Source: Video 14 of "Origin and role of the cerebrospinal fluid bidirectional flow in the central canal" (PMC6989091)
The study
The authors image the cerebrospinal fluid in the central canal, the fluid-filled channel running along the spinal cord, in zebrafish embryos at about one day of development. They combine live imaging, cilia mutants and physical modelling to study how the fluid moves and what it carries.

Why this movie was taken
It is part of a look at the natural content of the fluid, without injected beads. A one-day-old embryo expresses CD63-pHluorin (green, labelled CD63pH) in the yolk syncytial layer, after injection at the 1000-cell stage. CD63 is used here to label exosomes; pHluorin is a pH-sensitive GFP, brighter at neutral pH. The embryo was anaesthetised with tricaine, embedded in agarose and filmed at 28°C on a spinning-disk microscope. Single panel, side view: rostral left, caudal right, dorsal up, ventral down. The printed clock runs from 0 to 23.92 s over 259 frames (about 0.09 s apart). Scale bar 20 µm.

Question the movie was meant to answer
Is CD63-pHluorin-labelled material present in the central canal, and if so, how does it behave over time?

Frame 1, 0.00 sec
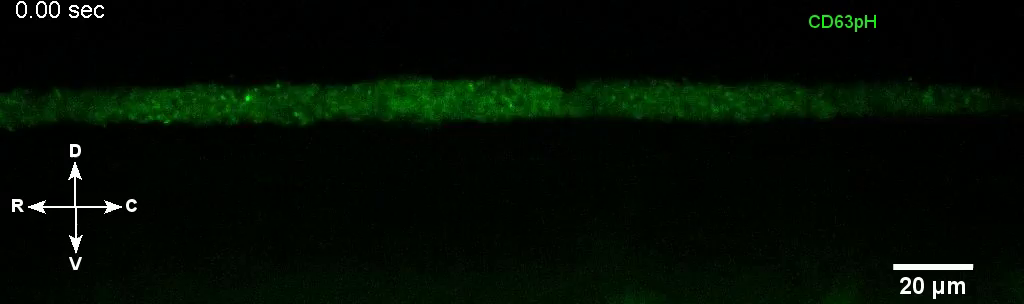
The central canal is a narrow, fluid-filled channel running through the spinal cord, lined by neuroepithelial cells. At about one day, motile cilia, concentrated on the ventral side, beat into the lumen. Work in zebrafish shows that they drive cerebrospinal fluid caudally along the ventral side, with return flow rostrally along the dorsal side. Muscle contractions can also move the fluid, but tricaine largely removes that input here.

The reporter was made in the yolk syncytial layer, outside the nervous system. CD63 sits in the membranes of multivesicular bodies and the exosomes they release. Its pHluorin is dim in acidic compartments and bright at neutral pH, so it favours vesicles exposed to extracellular fluid. The test is whether such material is in the canal, and whether it is carried, jitters or stays attached.

Labelled material is already there: a band about 10 µm across holds a haze and many puncta, one especially bright, while the surrounding spinal cord is almost dark. That contrast places the material in the lumen or on its lining and argues against strong expression in neural cells. The puncta are probably exosomes or clusters of them, the haze unresolved or out-of-focus vesicles. How they reached the canal, and whether they move, one frame cannot say.

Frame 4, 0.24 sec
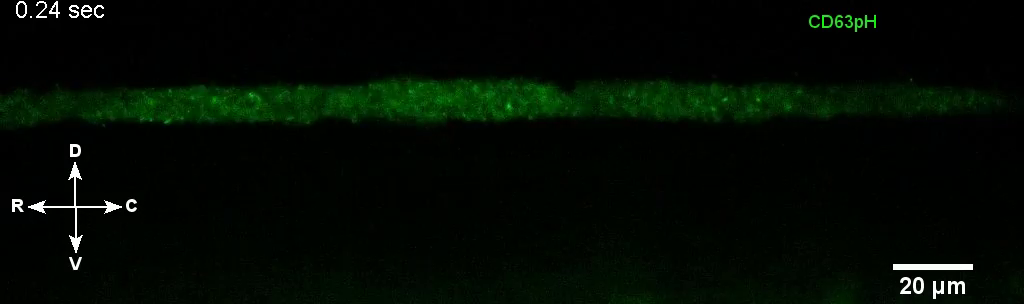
The canal holds CD63-pHluorin material that seems to be mostly loose in the fluid. Within about a quarter of a second its fine speckle rearranges along the canal, while the outline of the labelled band stays put. Camera noise adds to this flicker, so the larger puncta are the better guide.

These do not all behave alike. One bright punctum in mid-canal stays within about half a micron while brightening, whereas a fainter, more dorsal one seems to shift roughly 1 µm caudally as it fades. The brightest punctum of the first frame dims with little displacement. The vesicles probably drift in and out of the optical section; a pH change would be a less likely cause.

Vesicles of about 100 nm would diffuse around 1 µm in this time, and reported cilia-driven flow of several µm/s would carry them about as far. This interval therefore cannot separate jitter from transport, nor show that the steadier punctum is attached.

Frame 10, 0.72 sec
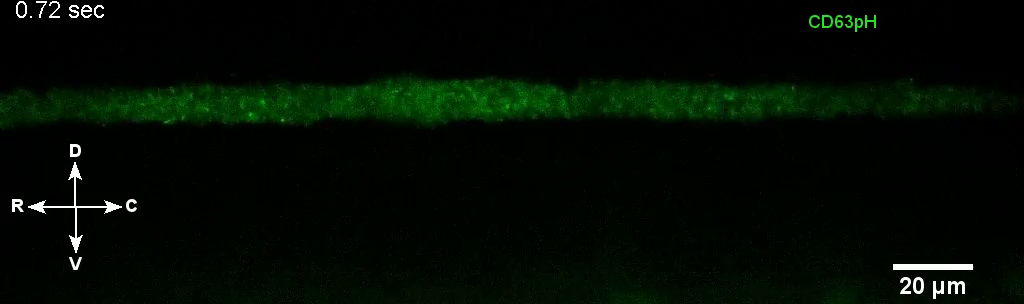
Two behaviours now separate in the canal: most CD63-pHluorin material keeps rearranging in the fluid, while some is held at the ventral lining. In the rostral part of the canal, one elongated, bright punctum on the ventral border keeps its position and tilt for the whole half second. A free 100 nm vesicle would typically diffuse well over 1 µm in this time, so it is probably attached to the floor-plate surface, or caught on something there; being much larger would also slow it.

A second ventral punctum, further caudal, is not held in the same way. It drifts about 2 µm rostrally along the border, then pauses within about 0.5 µm from about 0.5 s. That is opposite to the known caudal flow on this side, so diffusion or local stirring by the unlabelled cilia is more likely than steady transport.

Within the lumen, the brightest punctum brightens, then blurs and dims with little net travel, as expected for a vesicle or cluster leaving focus. A fainter neighbour drifts about 2 µm rostrally and ventrally. With so few traceable particles, this shows mobility but no directed transport.

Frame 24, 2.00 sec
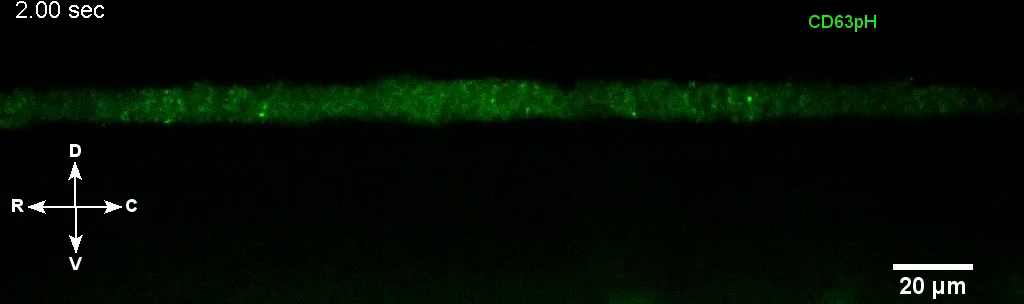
CD63-pHluorin material in the canal splits more clearly into a mobile pool and particles held near the lining. A compact, bright punctum in the rostral ventral lumen stays within about 1 µm for roughly a second. Another, caudal to the dorsal notch, becomes clear near 1.4 s, shifts slightly ventrally, then stays by the ventral border to 2.0 s. A free 100 nm vesicle would typically diffuse 2–3 µm in these times, and flow would carry it further, so both are probably tethered, caught among cilia or slowed near the wall. A faint punctum on the far caudal dorsal border also holds its place, so retention is not only ventral.

The elongated ventral punctum noted earlier keeps its place and tilt through 2.0 s, which makes attachment to the lining more likely.

The mobile pool behaves differently. A mid-lumen punctum in the rostral canal travels about 4.5 µm rostrally in 0.8 s, and the ventral one that had paused drifts nearly 4 µm further rostrally by about 1.7 s, against the known ventral flow. In the dorsal half caudal to the notch, a bright punctum appears within 0.16 s, most likely by entering focus. Diffusion could explain the travel of both.

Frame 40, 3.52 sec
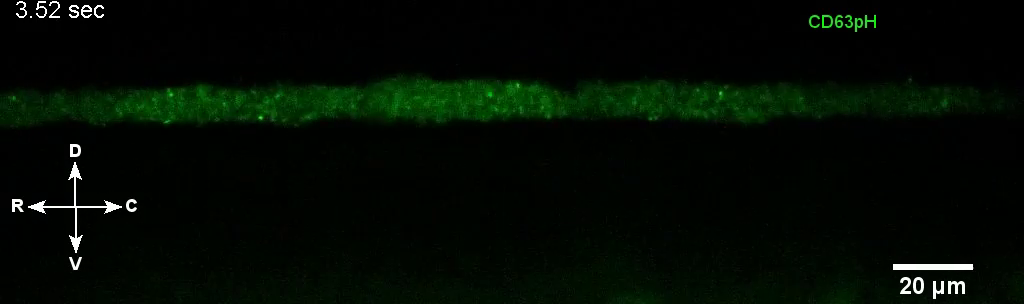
CD63-pHluorin material in the canal now shows the first hint of opposed transport. Caudal to the dorsal notch, a bright punctum in the dorsal half moves about 7 µm rostrally and slightly dorsally in 1.5 s, covering nearly half of that in the first 0.3 s. It dims near 3.0 s, so its identity is probable rather than certain. A punctum by the ventral border just rostral to it creeps 4–5 µm caudally, so my earlier suggestion that this one was held there now looks wrong.

Average speeds of about 3–5 µm/s and the dorsal–ventral split match known cilia-driven flow. A free 100 nm vesicle could diffuse roughly 4 µm along the canal in this time, so two tracks suggest, but do not prove, that flow carries these vesicles.

Retention is still better supported elsewhere: the bright rostral ventral punctum stays within about 1 µm throughout, as does the faint one on the far caudal dorsal border, probably attached to the lining or caught on it.

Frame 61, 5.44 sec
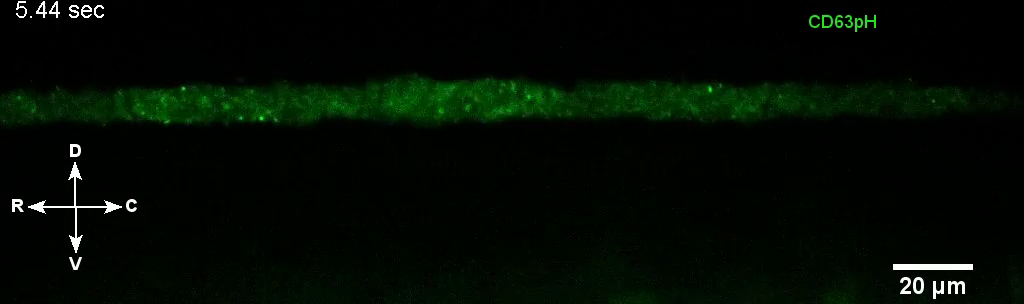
Directed transport does not become clearer here: CD63-pHluorin puncta wander, pause and move against the expected currents. In mid-canal, a bright punctum drops about 5 µm ventrally within about 0.6 s with little net travel along the canal, then lingers near the ventral border until 4.80 s. Diffusion could produce that crossing, as could local recirculation near beating cilia, and the pause suggests brief trapping or slowing beside the lining.

On the rostral dorsal border, another bright punctum creeps steadily about 3 µm caudally over these 1.9 s, opposite to the known dorsal return flow. Caudal to the notch, the dorsal punctum that had moved rostrally ends only about 2.5–3 µm further rostral, if it is the same particle. The caudal creep of its ventral neighbour cannot be followed, so the opposed-flow hint in my last note is now weaker.

The compact rostral ventral punctum has stayed put for over 4 s, when a free 100 nm vesicle would typically spread about 6 µm. The elongated one just rostral to it and the caudal dorsal one also hold. Attachment or entrapment is now the better explanation for all three.

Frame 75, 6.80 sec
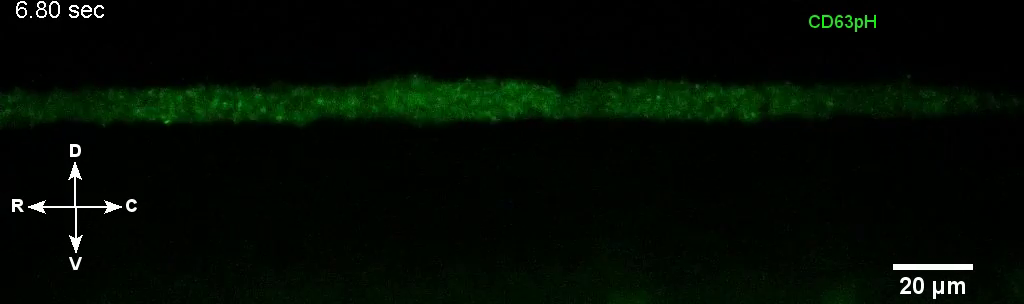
The canal's ventral lining now shows both stable retention and the loss of a lingering particle. In the rostral canal, the elongated CD63-pHluorin punctum on the ventral border still keeps the place and tilt it had at the start, 6.8 s ago, when a free 100 nm vesicle would typically diffuse about 8 µm along the canal. It is probably attached or caught on the floor-plate surface.

About 24 µm further caudal, the compact, bright ventral punctum wobbles by about 1 µm until 6.32 s, rises slightly into the lumen, shifts about 2 µm rostrally and is gone by 6.56 s. Probably it escaped a temporary trap or left focus; bleaching or acidification cannot be excluded.

Dorsally, particles move in both directions. The punctum caudal to the notch travels about 2.5 µm rostrally in 0.8 s before fading, the direction and roughly the speed of the known return flow. The one on the rostral dorsal border instead leaves it, moving about 3.5 µm caudally and 3 µm ventrally. Diffusion could carry either that far, so together they do not revive the opposed-flow case. The faint caudal dorsal one still holds.

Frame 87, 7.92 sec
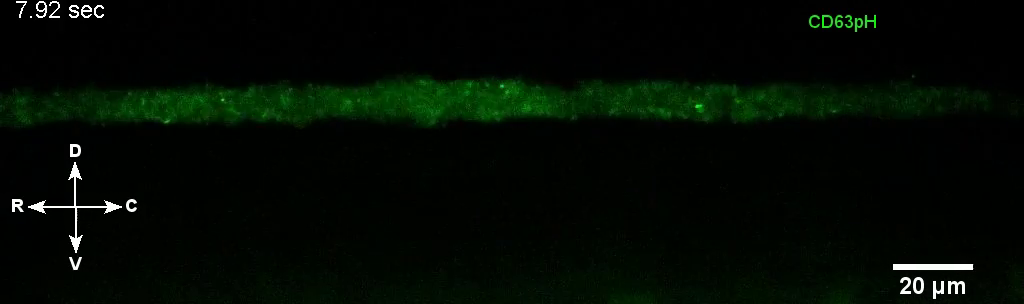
The clearest particle yet in the canal drifts across the mid-lumen, where CD63-pHluorin material is neither stuck nor swept away. Caudal to the dorsal notch, a compact, bright punctum is clear by 6.96 s. It sinks steadily about 2 µm ventrally while shifting 1–1.5 µm rostrally by 7.92 s. A free 100 nm vesicle would typically diffuse about 3 µm along each axis in that time, so diffusion suffices. The small, smooth steps and brightness hint at a larger, slower cluster. Opposed dorsal and ventral flows would nearly cancel at this depth, which could also explain the weak travel along the canal.

Rostral to the notch, a dorsal punctum appears near 7.5 s, shifts about 1 µm caudally, then seems to jump about 3 µm rostrally in 0.24 s. If it is one particle, this reversal fits diffusion, perhaps with some dorsal flow.

The elongated rostral ventral punctum still holds, strengthening the case for attachment. The caudal dorsal one creeps about 1 µm caudally, so it may be only loosely held.

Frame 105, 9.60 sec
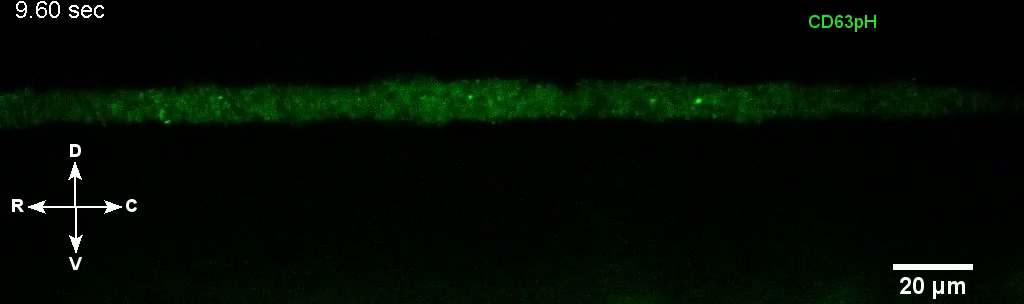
The canal's most traceable free-looking CD63-pHluorin particle now behaves as if confined. The bright mid-lumen punctum caudal to the notch stays within about 1 µm along the canal for 1.7 s and rises about 1.5 µm, undoing most of its earlier sinking. A free 100 nm vesicle would typically diffuse about 4 µm along each axis, so a larger cluster, or one snagged on unlabelled cilia or other material, is more likely. Near-cancelling flows at this depth could limit its drift, but would not stop diffusion. My earlier remark that it was not stuck now looks too firm.

Rostral to the notch, the dorsal punctum lingers until 8.16 s, lies about 3 µm further rostral by 8.48 s if it is the same particle, and then fades. That fits dorsal return flow or diffusion.

The elongated rostral ventral punctum still holds its place and tilt. A faint mid-canal speck also stays on the ventral border from 8.72 s, so retention there probably occurs at several sites.

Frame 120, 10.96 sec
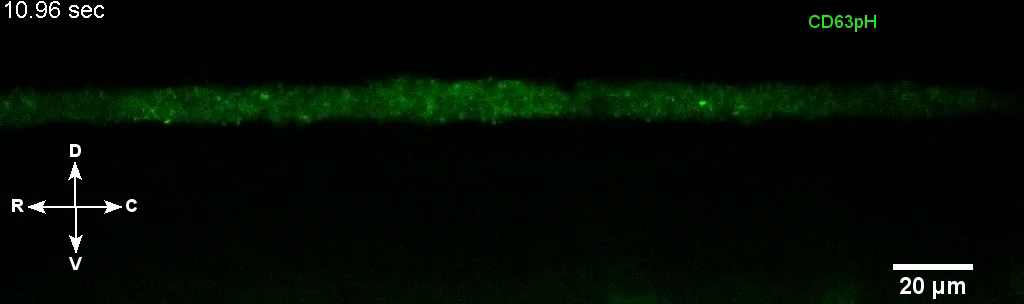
The canal fluid still holds CD63-pHluorin particles restrained both within the lumen and along its lining. The bright mid-lumen punctum caudal to the notch shifts only about 1 µm caudally and slightly ventrally in this interval, so it has stayed within roughly 1 µm along the canal since 7.92 s. For size alone to slow diffusion that much, the cluster would need to be roughly 3 µm across, larger than it appears. I now favour a flexible tether or snag, perhaps on unlabelled cilia or extracellular material. A second, fainter mid-lumen punctum in the rostral canal also stays within about 1–1.5 µm throughout, so restraint away from the walls is probably not unique to one particle.

On the ventral border, the mid-canal speck wobbles by less than 1 µm, extending its stay to over 2 s, while the elongated rostral punctum keeps its place. Both probably remain attached or caught.

The mobile pool behaves differently. Between these two, a ventral punctum moves about 3 µm caudally from 9.97 to 10.71 s, the direction and roughly the speed of the known ventral flow, though diffusion could do the same. Other mid-canal puncta brighten and fade, best explained by passage through focus.

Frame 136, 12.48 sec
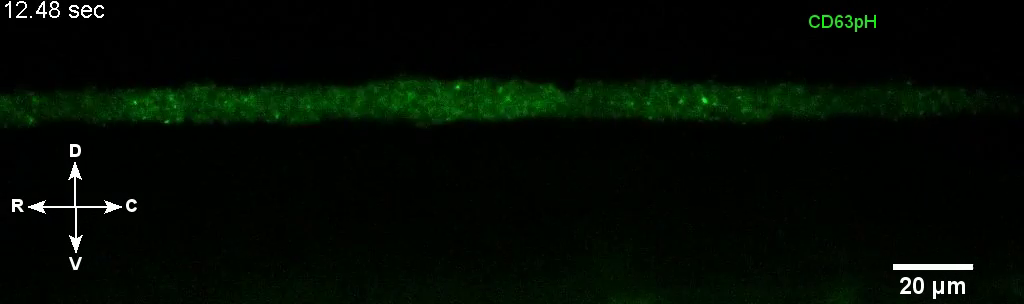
The canal lining probably slows or briefly catches CD63-pHluorin particles as well as holding a few for longer. In mid-canal, a bright punctum enters view near the ventral border by 11.28 s, creeps about 2 µm caudally and 1 µm ventrally by 12.0 s, then fades. Ventral cilia-driven flow would push it that way, but the reported speeds would usually carry it further, and diffusion alone could cover this distance. A fainter speck just caudal to it holds within about 0.5 µm from 11.28 to 12.0 s, whereas the border speck I called retained last time no longer stands out, so its hold was at most temporary.

Dorsally, puncta brighten from 12.0 s, but they cannot be matched securely between frames and give no support for rostral return flow.

The bright mid-lumen punctum caudal to the notch rises only about 1 µm. It has stayed within about 1 µm along the canal for 4.5 s, when a free 100 nm vesicle would typically diffuse about 6 µm, strengthening the case for a tether or snag. The rostral ventral punctum also keeps its place.

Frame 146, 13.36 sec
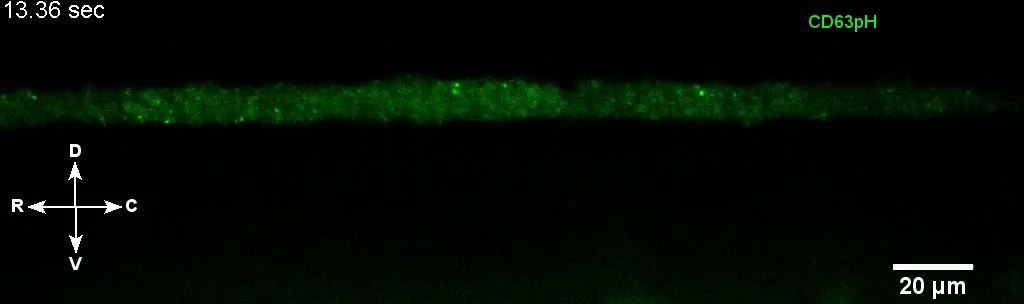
The canal's dorsal side probably also holds some CD63-pHluorin particles back. About 28 µm rostral to the notch, a punctum near the dorsal border moves just over 1 µm away, returns, and from 12.96 s stays within about 0.5 µm. Another, some 11 µm further caudal, stays within about 1 µm from 12.96 s. Either return flow of several µm/s or free diffusion of a 100 nm vesicle (2–3 µm in 0.9 s) would usually move the first further, so it is probably slowed or loosely caught at the lining. The second track is too short to tell.

Just beneath the first, another particle sharpens from 13.12 s while climbing about 1.5 µm, probably entering focus by diffusion. They end about 2 µm apart, without evidence of binding.

The bright punctum caudal to the notch rises nearly 2 µm into the dorsal half but shifts only about 1 µm rostrally. A tether there must be flexible, allowing movement across the canal. The rostral ventral punctum still holds.

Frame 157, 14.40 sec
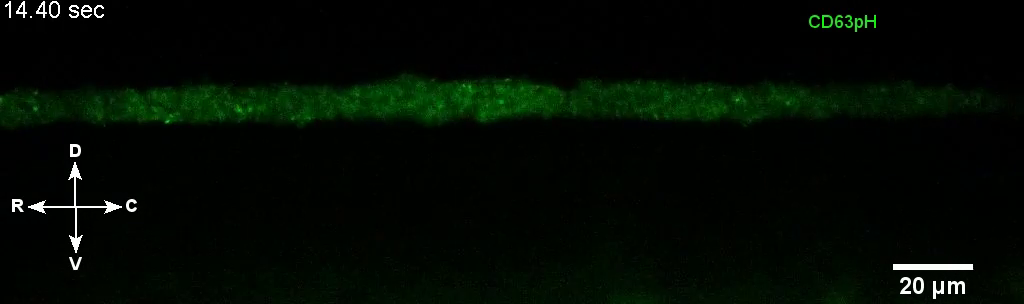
The canal now loses its best example of a restrained luminal particle. The CD63-pHluorin punctum caudal to the notch holds within about 0.5 µm along the canal until 13.84 s, then fades and can't be identified at 14.40 s. It had stayed nearly in place for almost 7 s, so a tether or snag remains likely. Its loss could mean release or movement out of focus; bleaching is also possible. A punctum some 9 µm further caudal at 14.40 s more likely continues a separate neighbour already visible at 13.76 s.

Near the dorsal border, the close pair dims and shifts about 2–3 µm caudally, opposite to the known return flow. Diffusion of a free 100 nm vesicle could account for this, weakening my suggestion that the upper one was loosely caught. Their changing spacing gives no sign of a stable bond.

A mid-lumen particle probably enters focus by 13.84 s and lingers within about 1 µm, too briefly to show trapping. The rostral ventral punctum still holds, remaining the strongest case for attachment.

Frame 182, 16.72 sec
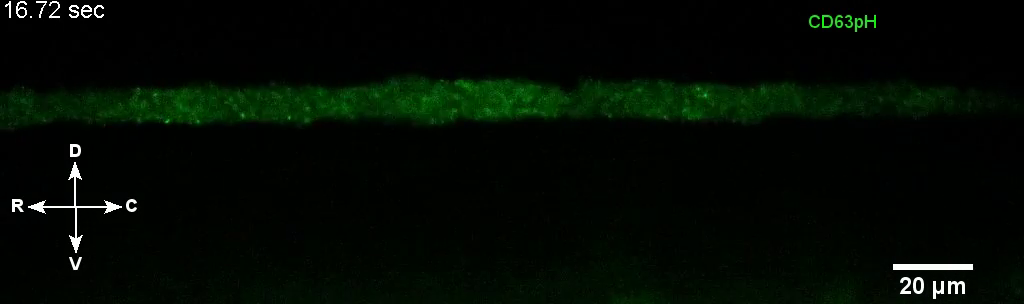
The restrained luminal CD63-pHluorin particle has probably not left. By 14.80 s a bright punctum lies caudal to the notch, at almost the same axial position where that one faded. It holds within about 1 µm until 15.20 s, then moves about 3 µm dorsally and nearly 2 µm rostrally by 15.52 s. A bright punctum is there again at 16.72 s, though its identity in between is uncertain. Calling it lost at 14.40 s was therefore premature; a flexibly tethered particle swinging in and out of focus fits better, although a newcomer is possible.

Closer to the notch, a dorsal punctum travels about 3 µm rostrally between 15.05 and 16.0 s, then pauses. Dorsal return flow would push it that way, but diffusion could carry it as far.

The ventral lining shows several retained particles. The elongated rostral punctum has kept its place since the start, over 16 s, which strongly favours attachment. A second, about 30 µm further caudal, wobbles by around 1 µm from 14.80 s, so its hold is probably looser. Between them, another punctum appears at the border by 16.00 s, then moves nearly 2 µm caudally and 2 µm back into the lumen. Ventral flow or diffusion could carry it.

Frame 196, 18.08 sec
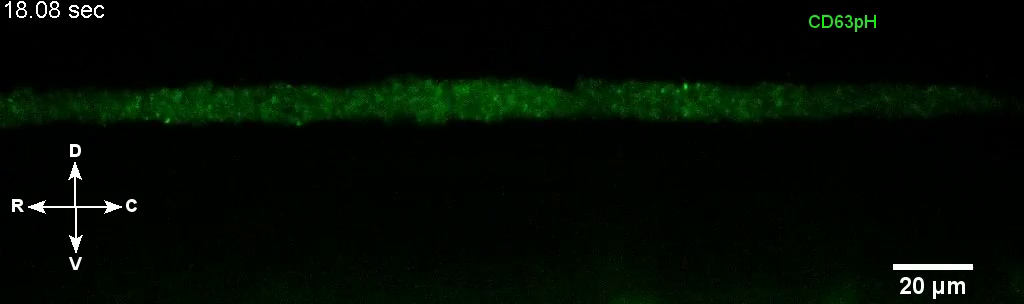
The restrained luminal CD63-pHluorin particle now seems to be travelling with the expected dorsal return flow. The bright punctum caudal to the notch holds until 16.96 s, then moves rostrally and dorsally. It dims near 17.6 s but stays traceable, and by 18.08 s it lies about 4 µm rostral and 2 µm dorsal of where it started. Its average of nearly 4 µm/s fits reported cilia-driven flow (PMC6143598) and suggests that it slipped a loose snag, weakening my flexible-tether explanation. A free 100 nm vesicle could diffuse nearly as far, so this single track does not establish flow.

On the ventral lining, the elongated rostral punctum still keeps its place, as expected for attachment. About 33 µm further caudal, another stays within about 0.5 µm from 17.44 s. It may be the looser particle noted before, caught again 2–3 µm caudally, or a newcomer. Elsewhere, a mid-canal dorsal punctum brightens at 17.44 s and fades by 17.84 s, probably crossing focus.

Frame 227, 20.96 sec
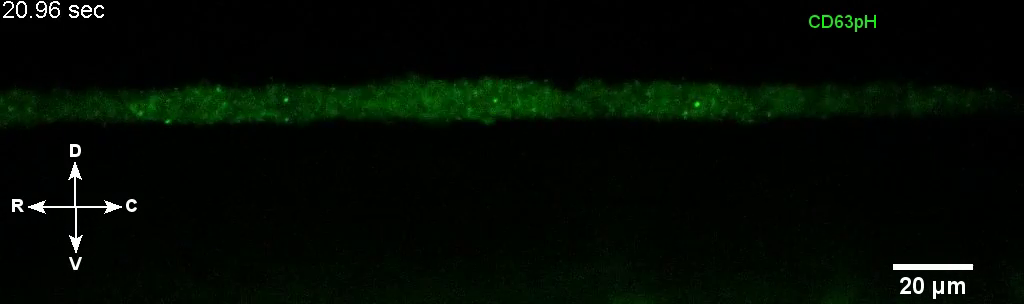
The restrained luminal CD63-pHluorin particle probably did not stay in the dorsal return flow, so my 18.08 s reading now looks too strong. By 18.96 s the bright punctum caudal to the notch has moved 1–2 µm caudally and 2 µm ventrally. It then dims, and a bright punctum at 20.48–20.96 s lies close to where this particle was at 16.96 s. If it is the same one, a flexible tether, confined diffusion or a slow local vortex fits better than steady flow; local vortices are known in this canal (PMC6143598). A newcomer remains possible.

Two mid-canal particles also move against the expected currents. On the ventral border, the recently caught punctum creeps about 3 µm rostrally by 20.00 s, then stays within about 1 µm. Above it, a dorsal punctum probably drifts 1–2 µm caudally while sinking. Diffusion, intermittent sticking or local recirculation could explain both.

The elongated rostral ventral punctum stays within about 0.3 µm, so attachment remains the best explanation.

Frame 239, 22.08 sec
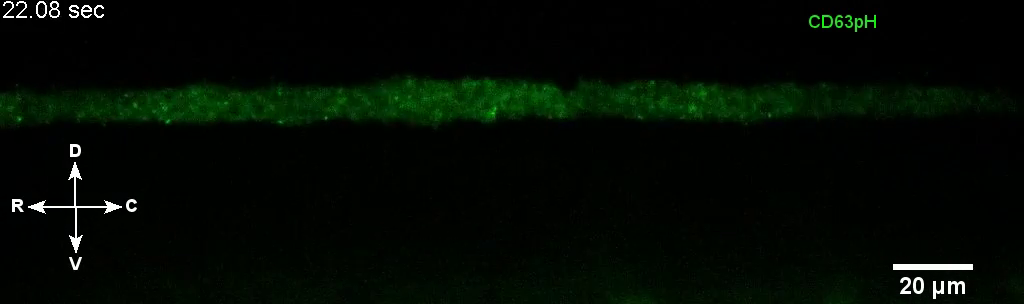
The ventral side of the canal now gains a pair of CD63-pHluorin particles, at least one of which probably arrived by crossing the lumen. A mid-canal punctum rostral to the notch dims, then seems to sink about 3 µm ventrally by 21.68 s, with little travel along the canal. If it is one particle, a free 100 nm vesicle could diffuse that far; steady caudal flow alone would not produce this crossing.

At 21.92 s two bright puncta lie about 2 µm apart near the ventral border. By 22.08 s they nearly overlap, while the lower one has shifted less than 1 µm. They might be meeting, or held by the same unlabelled cilia or lining, but overlap in projection for 0.16 s cannot show binding.

The bright punctum caudal to the notch fades by 21.36 s and cannot be matched securely afterwards, so the tether explanation gains nothing here. The elongated rostral ventral punctum keeps its place, remaining the best evidence for attachment.

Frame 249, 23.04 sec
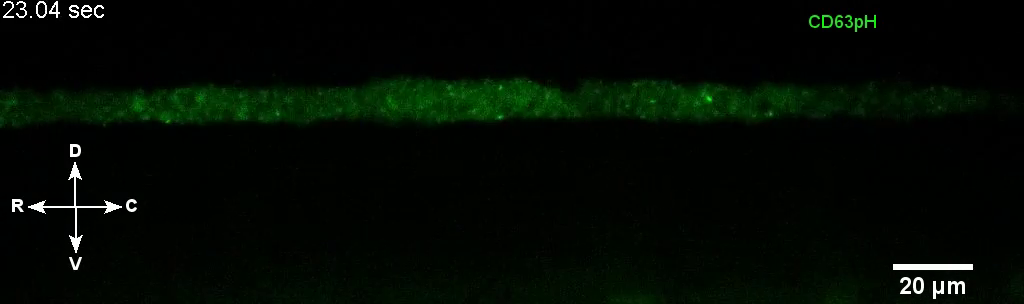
The pair of CD63-pHluorin particles on the canal's ventral side separates, so their meeting looks like a passing encounter, not lasting binding. The two still nearly overlap at 22.32 s, but by 22.72 s they lie about 3 µm apart. The lower one slides to the ventral border and moves nearly 2 µm caudally over the interval, slowing once it is there. The other probably moves 2–3 µm rostrally and slightly dorsally by 22.80 s before it is lost.

The caudal slide at about 2 µm/s has the direction of known ventral flow, and a wall could slow it further. Its partner's opposite move shows that steady flow does not govern both; diffusion of free 100 nm vesicles could explain either track, with cilia-driven stirring possible.

Caudal to the notch, a bright punctum stays within about 1 µm from 22.32 s and brightens, but its link to the earlier restrained particle is insecure. The elongated rostral ventral punctum still holds, as attachment predicts.

